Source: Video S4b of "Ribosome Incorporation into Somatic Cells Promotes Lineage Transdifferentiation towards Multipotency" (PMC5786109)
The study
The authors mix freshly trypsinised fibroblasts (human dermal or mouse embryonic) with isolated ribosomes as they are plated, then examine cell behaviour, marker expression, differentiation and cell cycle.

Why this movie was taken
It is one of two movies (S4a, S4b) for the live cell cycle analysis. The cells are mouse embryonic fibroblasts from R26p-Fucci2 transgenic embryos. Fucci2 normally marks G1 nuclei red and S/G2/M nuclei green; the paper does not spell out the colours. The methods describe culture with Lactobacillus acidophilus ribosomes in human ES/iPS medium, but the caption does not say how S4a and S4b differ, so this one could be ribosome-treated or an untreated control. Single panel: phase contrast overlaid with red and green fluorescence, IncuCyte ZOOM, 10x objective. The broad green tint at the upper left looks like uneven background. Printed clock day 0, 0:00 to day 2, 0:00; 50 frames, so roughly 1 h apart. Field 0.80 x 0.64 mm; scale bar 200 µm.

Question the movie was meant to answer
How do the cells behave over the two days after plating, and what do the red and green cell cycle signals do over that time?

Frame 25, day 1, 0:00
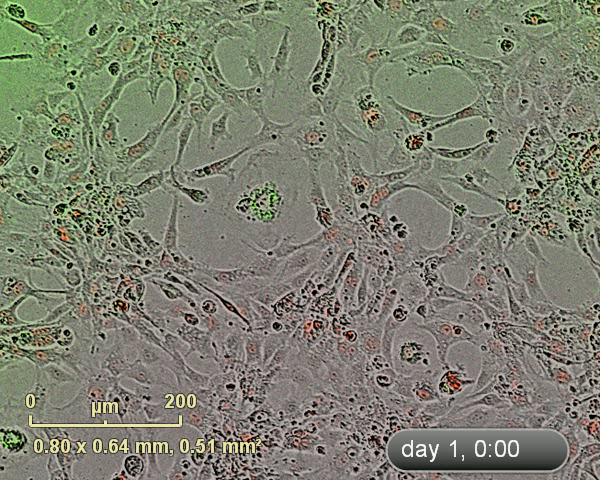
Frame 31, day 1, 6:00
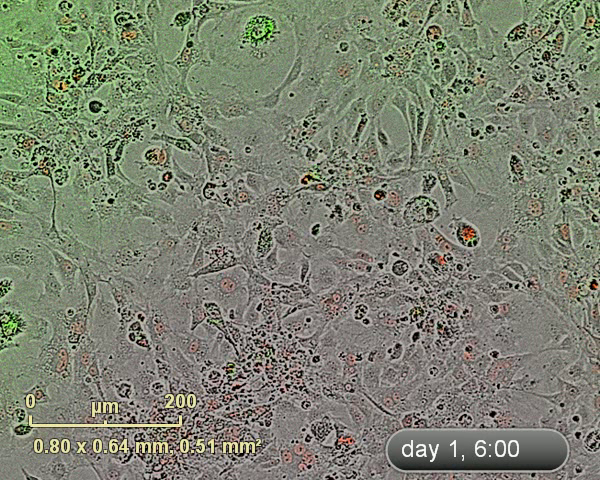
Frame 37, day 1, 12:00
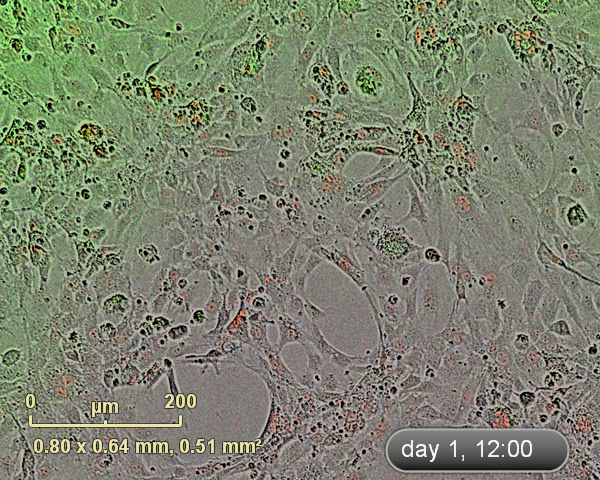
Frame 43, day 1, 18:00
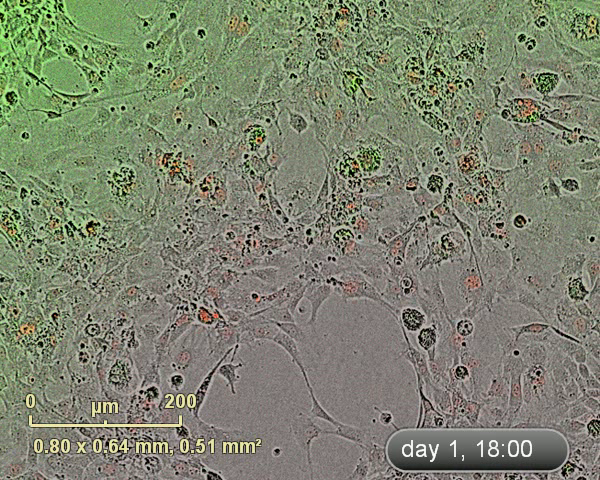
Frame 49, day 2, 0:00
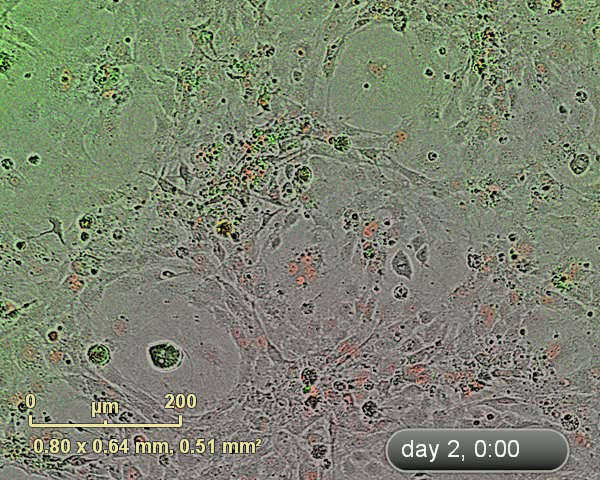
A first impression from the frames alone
The fibroblast sheet seems to tear twice at the same place. Measured from the fixed veiled cell, the rounded gap of about 150 µm at day 1 4:00 (closed by 8:00) and the paired openings that appear by 12:00 and merge to nearly 290 µm at 19:00 have almost the same position. The earlier gap's centre falls between the two later openings. My notes treated these as separate events. A second opening of about 130 µm to the side of the veiled cell at 7:00-8:00 closed and did not visibly reopen. I infer a local weak spot: depleted or poorly adhesive matrix, a thin patch of few large cells, or a persistent focus of tension from the packed neighbours. This would be a sheet repeatedly dewetting and rewetting at a fixed site, not tearing at random.

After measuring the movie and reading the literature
A cell-sheet gap closes; new holes open nearby
In a crowded layer of mouse fibroblasts, a patch that had never fully filled in closes, and a few hours later two real holes open on either side of it and merge over the same spot, but this happened once in one field and does not show that the layer has a fixed weak point.

The sheet did not tear twice at one place. In 0 of 3 hole sites examined in this one field did a closed sheet tear, heal and tear again. What cannot be tested is the cause: there is no traction, no matrix stain and no second mouse sheet.

The field jumps by up to about 400 um between hours, so I registered it by cell texture. Twenty-one frames share one coordinate frame with a median error near 4 um, including all but one of the reader's hours. The reader's positions hold up.

The meaning changes. At 18 to 26 h the central patch is still open ground crossed by strands; the rounded gap at 28 h is the last of the original network to fill, and it is almost covered at 32 h. This is late closure, not a tear.

The second episode is real opening. From 35 h two smooth-rimmed holes appear, 104 and 125 um either side of the old centre, with cells between. Hole B opens in ground that was covered at 18-32 h (0-14% low-texture); hole A's ground had been partly open at 19 h. The holes reach about 19,000 um2 each at 40 h, merge, and refill by 46-47 h.

At onset they overlap 18% of the old footprint against 7% by chance (p=0.14; 0.09-0.17 with outline jitter). Once grown they cover 75-91% of it, a post hoc figure from a hole that fills much of the field.

Measurements against my reading: thin or open ground at 25-29 h is enriched 1.3-1.5 fold under the late hole, significant only at loose thresholds, and the top-left site, like A, had been partly open before it opened at 35 h. For it: the right site closed after 31 h and did not reopen in visible frames to 46 h, and the top-left site was closed at 39 and 42 h. Thin patches that stay thin remain possible; a fixed weak substrate is unlikely.

The human fibroblast sheet S3b stays closed in the frames viewed; other opened movies show clusters. The paper cites this movie only for cell cycle colours, and Figs 1, 3 and 5 do not show this sheet.

Contractility-driven holes in dense smooth muscle sheets are published, as are models of holes that heal or persist. The best reading is ordinary: delayed closure, then probable contractile opening nearby (about 65%; tension inferred). A fixed-stage repeat with many holes would test memory of place.

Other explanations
1. Thin patches stay thin, so late-closing ground opens more easily (about 20%). For: enrichment at loose thresholds; site A and top-left had earlier gaps. Against: site B had none; onset overlap p=0.14; right and top-left sites did not reopen after closing.

2. Fixed poorly adhesive substrate or fixed tension focus, dewetting repeatedly (about 5%). For: the grown hole covers the old gap. Against: cells cover the old centre at 36-37 h and spread over it again at 43-47 h; 0 of 3 sites tore twice. No matrix or traction data.

3. Fluid shear, bubbles or plate motion (about 7%), untested. For: large field jumps and hourly gaps between frames. Against: taut rims, growth over about 8 h.

4. Mismatched reference cell (about 3%). Against: texture registration without that cell, residual 2.7 px.

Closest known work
Nearest: PMC10008632 (opened at passages). Smooth muscle sheets at high seeding density spontaneously develop holes within 24 h through contractility, modelled as brittle fracture then active dewetting. Same: contractile mesenchymal cells, high density, holes bridged by strained cells. Differs: those holes lead to 3D clusters; these refill within hours.

PMC13469578 (opened at passages): model in which holes in monolayers heal or persist depending on friction and activity. Same: opening and healing. Differs: simulation, motivated by MDCK.

PMC8478414 (opened at passages): rat embryonic fibroblasts retract and condense on soft substrates, likened to active dewetting. Differs: confined patterns, no healing holes in passages read.

Left as new: only that mouse embryonic fibroblast holes here refill within hours, and one positional overlap. Searches for same-site recurrence found no match in cultured sheets.

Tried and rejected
Consecutive-frame registration alone fails for many pairs because the stage jumps; all pairs up to 8 frames apart were used. Strict segmentation finds the large holes but only 0.25 of the early gap in frame 29 and none in frame 27, so its whole-field null (p=0.49) is not counted; outlines were drawn by hand and jittered. Finer thresholds recover 0.28-0.54 of the early gap but also take in thin lamellae, so the p-value depends on threshold. Low texture cannot separate bare ground from very thin cells. In a check the frame 44 test used p=0.017 against a single chosen site and is not independent of frames 41 and 45. Scale bar and clock hide part of the site in frames 22, 26, 32, 36, 40 and 43. Unregistered frames say nothing about the site.

